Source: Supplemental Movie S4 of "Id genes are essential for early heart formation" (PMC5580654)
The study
The authors investigate which intracellular factors control early heart cell fate, using mouse and human embryonic stem cells, frog embryos and mouse embryos. One part concerns human H9 embryonic stem cells stably overexpressing mouse Id1, collected as progenitors at day 5 and then left in basal medium without added cytokines until day 15.

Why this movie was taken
It is part of the physiological assessment of the day 15 cultures. Live cells were loaded with the calcium-sensitive dye Fluo-4 (brighter when intracellular calcium rises). Single greyscale panel, 300 by 300 pixels, 356 frames, with no printed clock, label or scale bar. The paper gives 100 frames per second for its high-speed optical recordings; the playback rate and true duration of this file are not confirmed. The file's own caption is uninformative; the movie was identified from its number and the text. No drug treatment is mentioned for this movie.

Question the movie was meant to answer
Does the intracellular calcium signal in these cells change over time and, if so, where and with what temporal pattern?

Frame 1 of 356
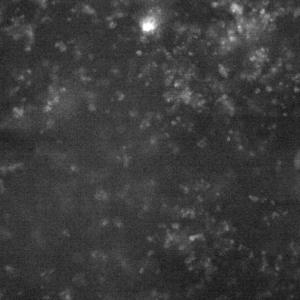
These are living day 15 cells descended from human embryonic stem cells that overexpress Id1, a protein that blocks bHLH transcription factors by binding their E-protein partners. The study concerns early heart fate, so the question is whether these cells handle calcium as heart muscle does. In known cardiomyocytes, an action potential opens L-type channels, and the entering calcium triggers ryanodine receptors to release more from the sarcoplasmic reticulum. SERCA and the sodium–calcium exchanger then clear it, while gap junctions pass excitation to neighbours. Fluo-4 would report each such cycle as a fast rise and slower fall, shared across coupled cells. Non-excitable cells would more likely show a steady level or slow, unsynchronised changes.

The culture now looks like a dense, probably multilayered sheet between calcium transients: Fluo-4 is dim and diffuse across most of it, and cell borders cannot be resolved. Clustered small puncta stand out from this background, probably dye trapped in organelles or debris, so they need not mark high cytosolic calcium. One much brighter, compact body may be a rounded, dying cell with calcium overload. Because Fluo-4 brightness also depends on dye loading and thickness, a single frame cannot prove rest; only change over time can.

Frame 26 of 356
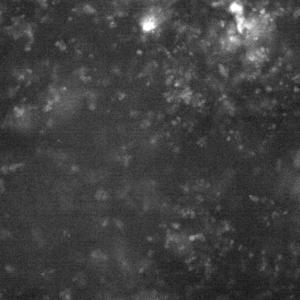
The cells fire one calcium transient and contract with it, which supports the earlier reading that frame 1 was a resting phase. Fluo-4 stays at baseline through frame 7. It rises first in the diffuse lower patch at frame 8, then at the lateral edge by frame 9, and by frame 10 in the upper cluster and the two patches on the opposite side; all peak by about frame 12 and then fade more slowly. A fast rise and slower fall across separated groups fits excitation-triggered calcium entry and release, followed by SERCA and exchanger clearance. The staggered onset suggests electrical spread through gap junctions, though one event cannot exclude separate pacemakers.

The tissue moves as well: puncta shift toward the lower patch as calcium rises, then back past their resting place by about frames 16-18, and are nearly home by frame 26. The tissue excited first probably pulls first, and the later tissue then pulls back.

The upper cluster keeps about 40% of its rise at frame 26, while the opposite patches keep under 20%, so clearance probably differs between cells. The compact body is already at the brightness ceiling, so it cannot show whether it responds. If frames are 10 ms apart, the main rise takes only some 30 ms, far faster than typical non-excitable calcium waves.

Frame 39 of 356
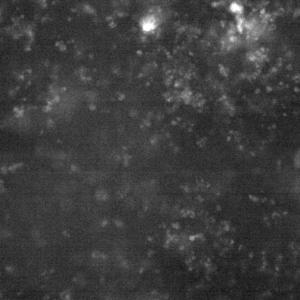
The cells finish clearing calcium from the first transient and fall back toward rest, with no second rise by frame 39. Fluo-4 in the lower patch, lateral edge and opposite patches drops to within a tenth of its peak rise, but the upper cluster still keeps about a fifth, so its cells continue to lag. The puncta hold nearly constant while the haze around them thins, which strengthens the view that they are trapped dye or debris and that the diffuse signal is the cytosol of responding cells. They also settle the last fraction of the way back to their resting places, so mechanical relaxation is almost over.

This slow tail fits SERCA and the sodium–calcium exchanger working more slowly as free calcium drops, though dye buffering can also prolong it. If frames are 10 ms apart, the fall from about frame 13 has lasted some 260 ms, much longer than the rise. During such a pause, known cardiomyocytes refill their stores and their channels recover; whether these cells fire again will test for rhythm.

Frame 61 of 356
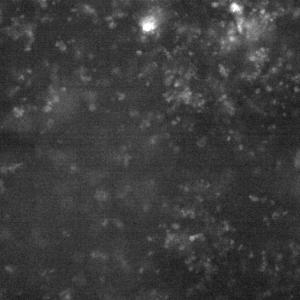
The cells stay in the quiet phase between transients: calcium finishes settling and no group fires again by frame 61. Fluo-4 is level within flicker in the lower patch, lateral edge and opposite patches. Removal by SERCA and the sodium–calcium exchanger has therefore probably come close to balancing resting leak and entry there.

The upper cluster is still losing signal and at frame 61 keeps about a tenth of its first rise, so it has not regained its frame 1 level. Its tail is nearly twice as slow as that of the lower patch when each is scaled to its own peak. Thickness or heavier dye loading would enlarge the signal without slowing it, so this supports slower calcium clearance in the cluster, although stronger dye buffering could also slow it. Two bright bodies at the top of the cluster keep much of the extra signal.

If frames are 10 ms apart, about half a second has passed since the peak. In known stem-cell-derived cardiomyocytes, pacemaker current and sodium–calcium exchange can slowly depolarise the membrane during such a pause, but Fluo-4 does not report voltage. One transient followed by quiet shows excitability, not yet rhythm.

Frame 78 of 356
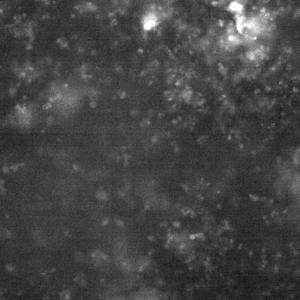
The cells fire a second calcium transient, showing that excitation recurs without any reported stimulus, as expected of spontaneously active heart muscle. Fluo-4 begins to rise in the lower patch alone at frame 67. At frame 68 that patch is well up and the lateral edge is joining, while the upper cluster is still at rest. By frame 69 the cluster and the two opposite patches are rising too; the lower patch peaks near frame 70 and the others at 71-72, and all are fading by frame 78.

This repeats the order of the first transient, so one pacemaking site driving a fixed route through gap junctions now looks more likely than independent pacemakers. The source itself may lie outside the field.

Onsets are about 60 frames apart, or roughly 0.6 s at 10 ms per frame, though one interval cannot establish regularity. Many puncta, and the compact body, move first toward the lower patch and then back the other way, and are still displaced at frame 78 when calcium is already well down. Motion that outlasts the calcium peak fits contraction, and it cannot explain the broad cytosolic rise.

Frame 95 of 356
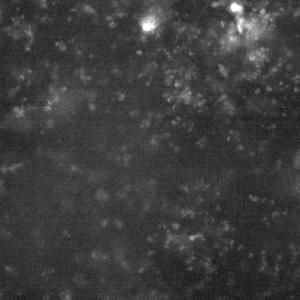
The cells clear the calcium of the second transient and relax, without firing again by frame 95. Fluo-4 falls fastest in the two opposite patches, which are already down to a fifth of their rise at frame 78; the lower patch and lateral edge reach that level by about frames 84-87, and the upper cluster fades more gradually. This resembles the tail of the first transient, so uptake by SERCA and extrusion by the sodium–calcium exchanger probably reset the cells in much the same way after each beat.

Tissue movement accompanies this recovery. The compact body and the puncta around the opposite patches slip back furthest, mostly by about frame 87. Many lower puncta also return, by a smaller distance and partly in a different direction, while one lower clump hardly moves. Displacements that differ across the tissue argue against stage drift and for real mechanical relaxation, probably as falling calcium leaves troponin and cross-bridges detach. The compact body may simply be carried by contracting neighbours.

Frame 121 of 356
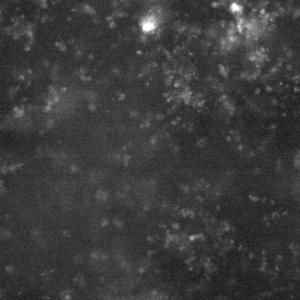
The cells pass through a second quiet phase and then begin a third transient at its very end. Through frame 120 Fluo-4 loses only a little more haze at the lateral edge and around the upper cluster and is level elsewhere, so removal by SERCA and the sodium–calcium exchanger has probably come close to balancing leak and entry again. The upper cluster once more settles slightly above its frame 1 level.

At frame 121 the lower patch rises by nearly a quarter of its usual beat, while every other group is still at rest. This is the same patch that led both earlier transients, so a single source in or near it, spreading outward through gap junctions, gains support. The puncta and compact body are still in place, so contraction has not yet begun; movement is largely confined to the transients, which supports contraction rather than drift.

This onset comes about 54 frames after the second, against about 60 for the first interval, so the activity is repetitive but not yet shown to be regular.

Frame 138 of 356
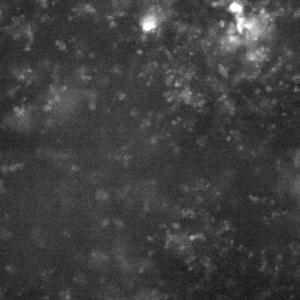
The cells complete the spread of the third transient, so the activity is repetitive and apparently spontaneous. From the lower patch, which had begun alone at frame 121, Fluo-4 reaches half its rise at the lateral edge by about frame 122 and in the upper cluster and the two opposite patches by about 123. The order matches the earlier beats and the whole field is recruited within about two frames, as rapid electrical spread through gap junctions would produce. The interval is about 54 frames against 60 before, so the rhythm is only roughly regular, as a pacemaker whose slow depolarisation varies from beat to beat could produce.

The lower patch peaks at frame 124 and the other groups one or two frames later. Recovery does not follow that order: the opposite patches lose half their rise in about four frames, the lower patch in six and the upper cluster in eight. At frame 138 the cluster still keeps over a third. Because this lag recurs after each beat, slower calcium clearance in the cluster gains support, with thickness adding only to its brightness. Puncta shift as calcium rises, swing back and are almost home by frame 138, again consistent with contraction and relaxation.

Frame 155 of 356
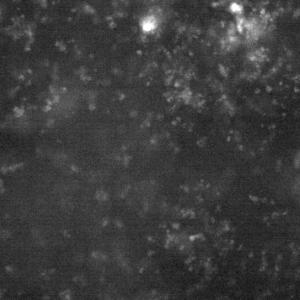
The cells finish clearing the third transient and stay quiet through frame 155, so this beat ends like the first two, with a slow tail and no second release. Fluo-4 loses the last of its haze in the lower patch, at the lateral edge and in the two patches opposite, with most of the loss in the first part of the interval. SERCA and the sodium–calcium exchanger are probably approaching balance with leak again.

The opposite patches had kept a tenth or so of their rise at frame 138 and now dim to rest, while the upper cluster falls from over a third to about a tenth. Scaled to its own peak, the cluster therefore still lags, which thicker or better-loaded tissue alone would not explain; slower uptake or extrusion, or stronger dye buffering, would.

The puncta and compact body barely move, consistent with mechanical relaxation being largely over. If intervals stay near 54–60 frames, the fourth beat should begin around frames 175–182.

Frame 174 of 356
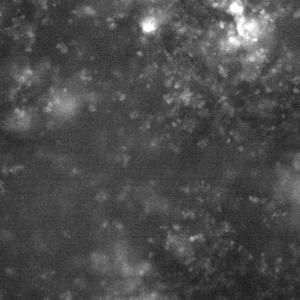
The cells fire a fourth calcium transient after a flat quiet phase, so repetitive beating is now well supported. Fluo-4 stays at rest through frame 171. At frame 172 the lower patch has made more than half its rise while the lateral edge is only starting; at frame 173 the edge and upper cluster are rising steeply and the two opposite patches follow, and by 174 all are bright. The lower patch therefore leads a fourth time. If frames are 10 ms apart, every group joins within about 20 ms, which fits rapid electrical spread through gap junctions followed by local calcium release; calcium diffusing from cell to cell would be too slow.

The interval is about 50 frames, slightly shorter than I predicted. Intervals near 60, 54 and now 50 suggest a modest quickening, perhaps from faster pacemaker depolarisation, though three intervals could simply vary.

Puncta in the upper half shift slightly as calcium rises, probably because contraction is beginning.

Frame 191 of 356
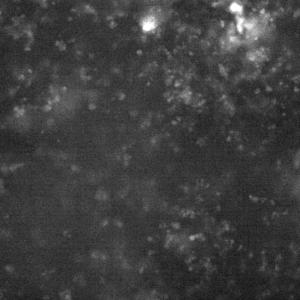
The cells complete the fourth calcium transient and clear most of it, with no new release by frame 191. The lower patch peaks at frame 175 and the other groups at 176, so activation again ends last away from the lower patch.

Recovery does not follow that order. The two opposite patches, among the last to fire, are down to about a third of their rise at frame 180, when the lower patch keeps over half and the lateral edge and upper cluster about 70%. At frame 191 the opposite patches are close to rest, the lower patch keeps about a tenth and the cluster over a quarter. How fast each group relaxes is therefore probably a property of its own cells, such as SERCA or exchanger capacity or dye buffering, rather than of when excitation arrives. All groups fall quickly at first and then more slowly, as removal would as free calcium drops.

Puncta swing furthest around frame 182, after calcium has peaked, and are nearly back by 191, with very different distances across the tissue, consistent with uneven contraction and relaxation. At the last two intervals of 50–54 frames, the next beat should begin around frames 222–226.

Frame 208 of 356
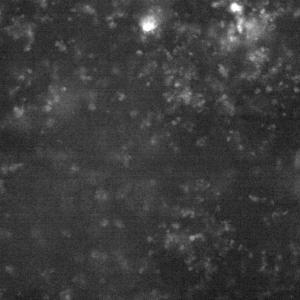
The cells finish the fourth recovery and remain quiet through frame 208, so this beat ends with the same slow tail as the earlier three. Fluo-4 loses a little more haze around the upper cluster, in the two patches opposite and at the lateral edge, with little further change over the last few frames. SERCA and the sodium–calcium exchanger have therefore probably brought removal close to balance with leak again.

No group brightens on its own during this pause. In known cardiomyocytes, overloaded stores can release calcium between beats as local waves; none is evident here, which fits release tied to shared excitation, although small sparks would be missed at this resolution. The puncta and compact body hardly move, so contraction has largely relaxed.

About 35 frames have passed since the fourth onset, still less than any interval so far, so this silence does not yet test whether the rhythm is quickening.

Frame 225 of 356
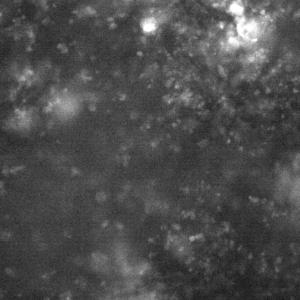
The cells fire a fifth calcium transient, again led by the lower patch. Fluo-4 is at rest everywhere through frame 221. At frame 222 the lower patch has made about half its rise while the lateral edge, upper cluster and two opposite patches are still at rest; by frame 225 all are high. Because this is a difference in onset, faster clearance in the lower patch cannot explain it. Excitation probably reaches that patch first and then spreads electrically through gap junctions, but the patch lies at the border of the field, so the pacemaker may sit just outside.

The interval is about 50 frames, the same as the last one, after roughly 60 and 54. The rhythm therefore quickened early and may now be settling. Faster pacemaker depolarisation is a plausible cause, perhaps from warming, light exposure or recovery after a pause, none of which is tested here.

Puncta in the upper half shift and blur as calcium rises, again consistent with contraction.

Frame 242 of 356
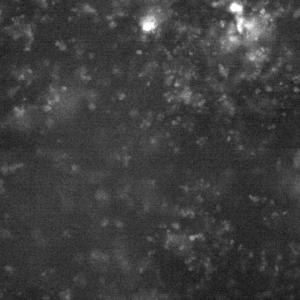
The cells clear the fifth calcium transient and relax, with no further release by frame 242. The lower patch peaks at frame 225 and the other groups one or two frames later, but the two opposite patches then fall fastest: by frame 228 they have already lost about a third, the lower patch about a quarter and the upper cluster under a tenth. At frame 242 the opposite patches keep less than a tenth of their rise and the cluster a quarter. Recovery again depends on the group rather than on arrival order, as SERCA and sodium–calcium exchanger capacity that differs between cells could produce.

The time course looks much like the fourth recovery. Since the first beat the lower patch has shortened its half-fall only from about seven frames to six, while the interval has shortened by about ten, so the early quickening comes mainly from a shorter pause between beats. That points to the pacemaker more than to calcium removal.

Puncta swing furthest near frame 231, then slip back and sharpen as calcium falls, consistent with relaxation. At about 50 frames per beat, the next onset should fall near frame 272.

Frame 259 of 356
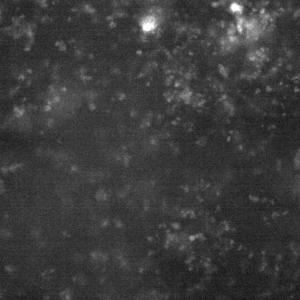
The cells finish the fifth recovery and stay quiet through frame 259, with no group firing early. Fluo-4 loses a little more haze at the lateral edge and in the two opposite patches and is level there over the last few frames. SERCA and the sodium–calcium exchanger have therefore probably brought removal close to balance with leak, as after each earlier beat.

Most groups return to their frame 1 level before firing again, so their transients do not merge even at the shorter interval. The upper cluster is the exception: it is still sinking slowly and remains above its frame 1 level, so each new beat there probably starts on a small residue of the last. In known cardiomyocytes, this pause lets channels recover and stores refill, neither of which Fluo-4 shows directly here. The puncta and compact body hardly move, consistent with relaxed tissue.

About 37 frames have passed since the fifth onset, less than any interval so far, so this silence does not test the rhythm.

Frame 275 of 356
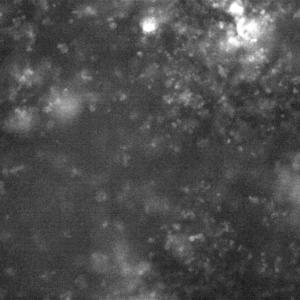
The cells fire a sixth calcium transient, again led by the lower patch. Every group stays at rest through frame 271. At frame 272 Fluo-4 has made half its rise in that patch while the lateral edge has barely started, and by frame 275 the upper cluster, lateral edge and two opposite patches are high. The lead has now recurred in every beat, which strengthens the case for one source in or just beyond the patch, with electrical spread through gap junctions.

Tissue between the upper cluster and lateral edge also brightens weakly, at a time between the lower patch and the cluster. Dimmer cells there may respond and help link the groups, though scattered out-of-focus light probably contributes.

The interval is about 50 frames, like the previous two. The quickening has therefore stopped: the rhythm shortened early and has now settled. Puncta in the upper half shift and blur again, consistent with contraction starting.

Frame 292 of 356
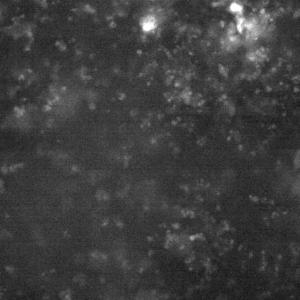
The cells clear the sixth calcium transient and relax, with no second release by frame 292. The lower patch peaks at frame 275 and the other groups at 276. By frame 278 the two opposite patches have nonetheless lost a third of their rise, slightly more than the lower patch, and by 283 they keep under a fifth while the upper cluster keeps over half. At frame 292 a slow tail remains mainly in the cluster and at the lateral edge. This matches earlier recoveries, so SERCA and the sodium–calcium exchanger probably handle each beat's load similarly, but at a different pace in each group.

No group shows a second rise on the falling phase. In known cardiomyocytes, early afterdepolarisations or re-entry can cause such extra rises; a smooth fall suggests one excitation per beat, though Fluo-4 does not measure voltage.

The tissue between cluster and lateral edge loses its weak haze slightly faster than the cluster, so it is not simply the cluster's scattered light. Its puncta shift slightly and sharpen, consistent with relaxation. At recent intervals, the next beat should begin near frame 322.

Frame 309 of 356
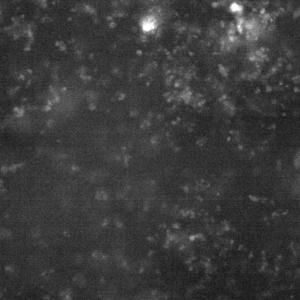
The cells complete the sixth recovery and stay quiet through frame 309, with no early or local firing. Fluo-4 thins a little more at the lateral edge and around the upper cluster, and is level within flicker elsewhere. SERCA and the sodium–calcium exchanger have therefore probably brought removal close to balance with leak, as in earlier pauses.

Calcium in most groups again settles to its starting level before the next beat. The upper cluster still rests above its frame 1 level, but by about the same small amount as in the earlier pauses, so residue there is not building up from beat to beat. Fluo-4 is uncalibrated, however, so a small drift in resting calcium could go unnoticed. The puncta between the cluster and the lateral edge hold their positions, consistent with relaxed tissue.

About 37 frames have passed since the sixth onset, shorter than every interval so far, so this silence adds nothing on rhythm; the last three intervals, all near 50 frames, already suggest that it has settled.

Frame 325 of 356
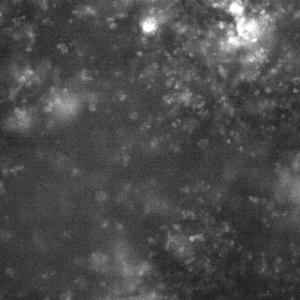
The cells fire a seventh calcium transient, so the repetitive beating continues. Fluo-4 is level in every group through frame 321. At frame 322 only the lower patch has begun to rise, at 323 it is high while the lateral edge is joining, and by frame 325 the upper cluster and two opposite patches are high too, with a weaker rise in the tissue between cluster and edge. The lower patch leads again, and recruitment of the whole field within about two frames fits rapid electrical spread through gap junctions.

The interval is about 50-51 frames. Four successive intervals now agree to within a frame after the early shortening from 60 through 54, so the cells have moved to a steady rhythm rather than varying at random. That is the course a pacemaker settling after a pause or disturbance might take; steady warming would more likely have kept shortening the interval. Six intervals average about 52 frames, or roughly 115 beats per minute if frames are 10 ms apart. Puncta in the upper half shift and blur with the rise, consistent with contraction starting.

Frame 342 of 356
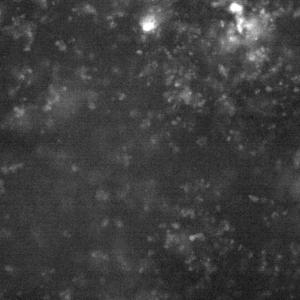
The cells clear the seventh calcium transient and relax, with no second release by frame 342. The lower patch peaks at frame 325 and the others at 326-327, in keeping with its earlier onset. As before, the opposite patches then recover fastest: they lose half their rise by about frame 330, the lower patch by 331, the lateral edge by 333 and the upper cluster only by about 335, where a slow tail remains.

At 10 ms per frame these half-recoveries would take only some 35-75 ms. Human stem-cell-derived cardiomyocytes are known for slow calcium cycling (PMC8998098), so together with the brisk rate this hints that the file's frames may be more than 10 ms apart. Absolute SERCA and exchanger speeds should not be read from it, but the contrast between groups does not depend on frame rate.

Puncta in the upper half keep moving until about frame 332, then slip back and sharpen, so mechanical relaxation trails the fall in calcium. At the settled interval, the next beat would fall after the movie ends.

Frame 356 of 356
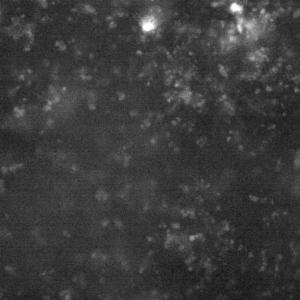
The cells finish the seventh recovery and stay quiet to the end of the movie. Fluo-4 thins a little more at the lateral edge and in the two opposite patches, which reach rest, while the upper cluster is still sinking at the last frame. The puncta hold their positions, so contraction has relaxed. Only some 34 frames have passed since the last onset, so this silence says nothing about rhythm.

Over the whole movie, calcium does change: seven brief transients recur, at first 60 and then 54 frames apart and afterwards every 50 or so, sweeping across the field in about two frames with the lower patch leading every time. Recurrence, rapid spread in a fixed order and accompanying tissue movement fit spontaneously beating, coupled cardiomyocytes better than slow non-excitable signalling. Voltage, gap junctions, SERCA and exchanger activity are inferred, absolute timing is unconfirmed, and without control cells this movie alone cannot show that Id1 caused the behaviour.

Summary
The cells behave as an electrically excitable, probably coupled sheet. Fluo-4 reports seven brief calcium transients that begin in the lower patch at frames 8, 67, 121, 172, 222, 272 and 322 (about 0.08–3.22 s if frames are 10 ms apart). In every beat the rise then reaches the lateral edge, and after it the upper cluster and the two opposite patches, crossing the field in about two frames. Each group rises in two to three frames. The opposite patches lose half their signal in about four frames, the lower patch in six to seven and the cluster in seven to eleven, with a slow tail. In known cardiomyocytes, an action potential opens L-type channels, ryanodine receptors release stored calcium, and SERCA and the sodium–calcium exchanger clear it; these steps are inferred here. The tissue moves with each beat, first toward the lower patch and then back past its resting place several frames after the calcium peak, consistent with contraction that follows excitation.

Intervals are about 60, 54, 50, 50, 50 and 51 frames, so early shortening and then stability describes them better than random variation. The upper cluster never regains its frame 1 level, so its pauses are not full recovery.

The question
Yes, intracellular calcium changes over time, as seven repetitive transients, absent in frame 1, evident in frame 275 and largely cleared by frame 356. They are strongest in the lower patch, lateral edge, upper cluster and two opposite patches; nearly all the tissue between brightens weakly in the same beats, part of which may be scattered light. Onset sweeps from the lower patch upward in all seven beats. Camera readout could add up to one frame to that delay, but not the whole of it. Absolute rate and speed of spread are unanswered, because neither 10 ms per frame nor scale is confirmed. The pattern fits spontaneously beating cardiomyocytes, but the movie cannot show that Id1 caused it.

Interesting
1. The movie seems to begin after a longer rest. The cluster, including two bright bodies at its top, is dimmer before the first beat than in any later pause, the first recovery is the slowest, and the interval then shortens to a steady 50 frames. In paced stem-cell-derived cardiomyocytes, beats after a pause also have slower calcium decay (PMC6695920). I am fairly sure of the residue and the interval change, less of the small change in decay, and only guessing at the pause. Longer recordings with voltage dye, at several light intensities, would test it.

2. The order of recovery differs from the order of activation: the opposite patches fire among the last but clear fastest, and the cluster clears slowest. Because this holds after scaling to each peak, thickness cannot explain it alone; cells may differ in SERCA, exchanger or dye buffering. The timing is secure, the cause is not. Blocking SERCA or the exchanger with contraction stopped, using a ratiometric dye, would test it.

3. Weakly responding tissue between the groups has intermediate onset times, so dim or deep cells there may conduct. Mixed scattered light could look similar. Voltage mapping, gap-junction block, and staining for connexin 43 and troponin would test it.

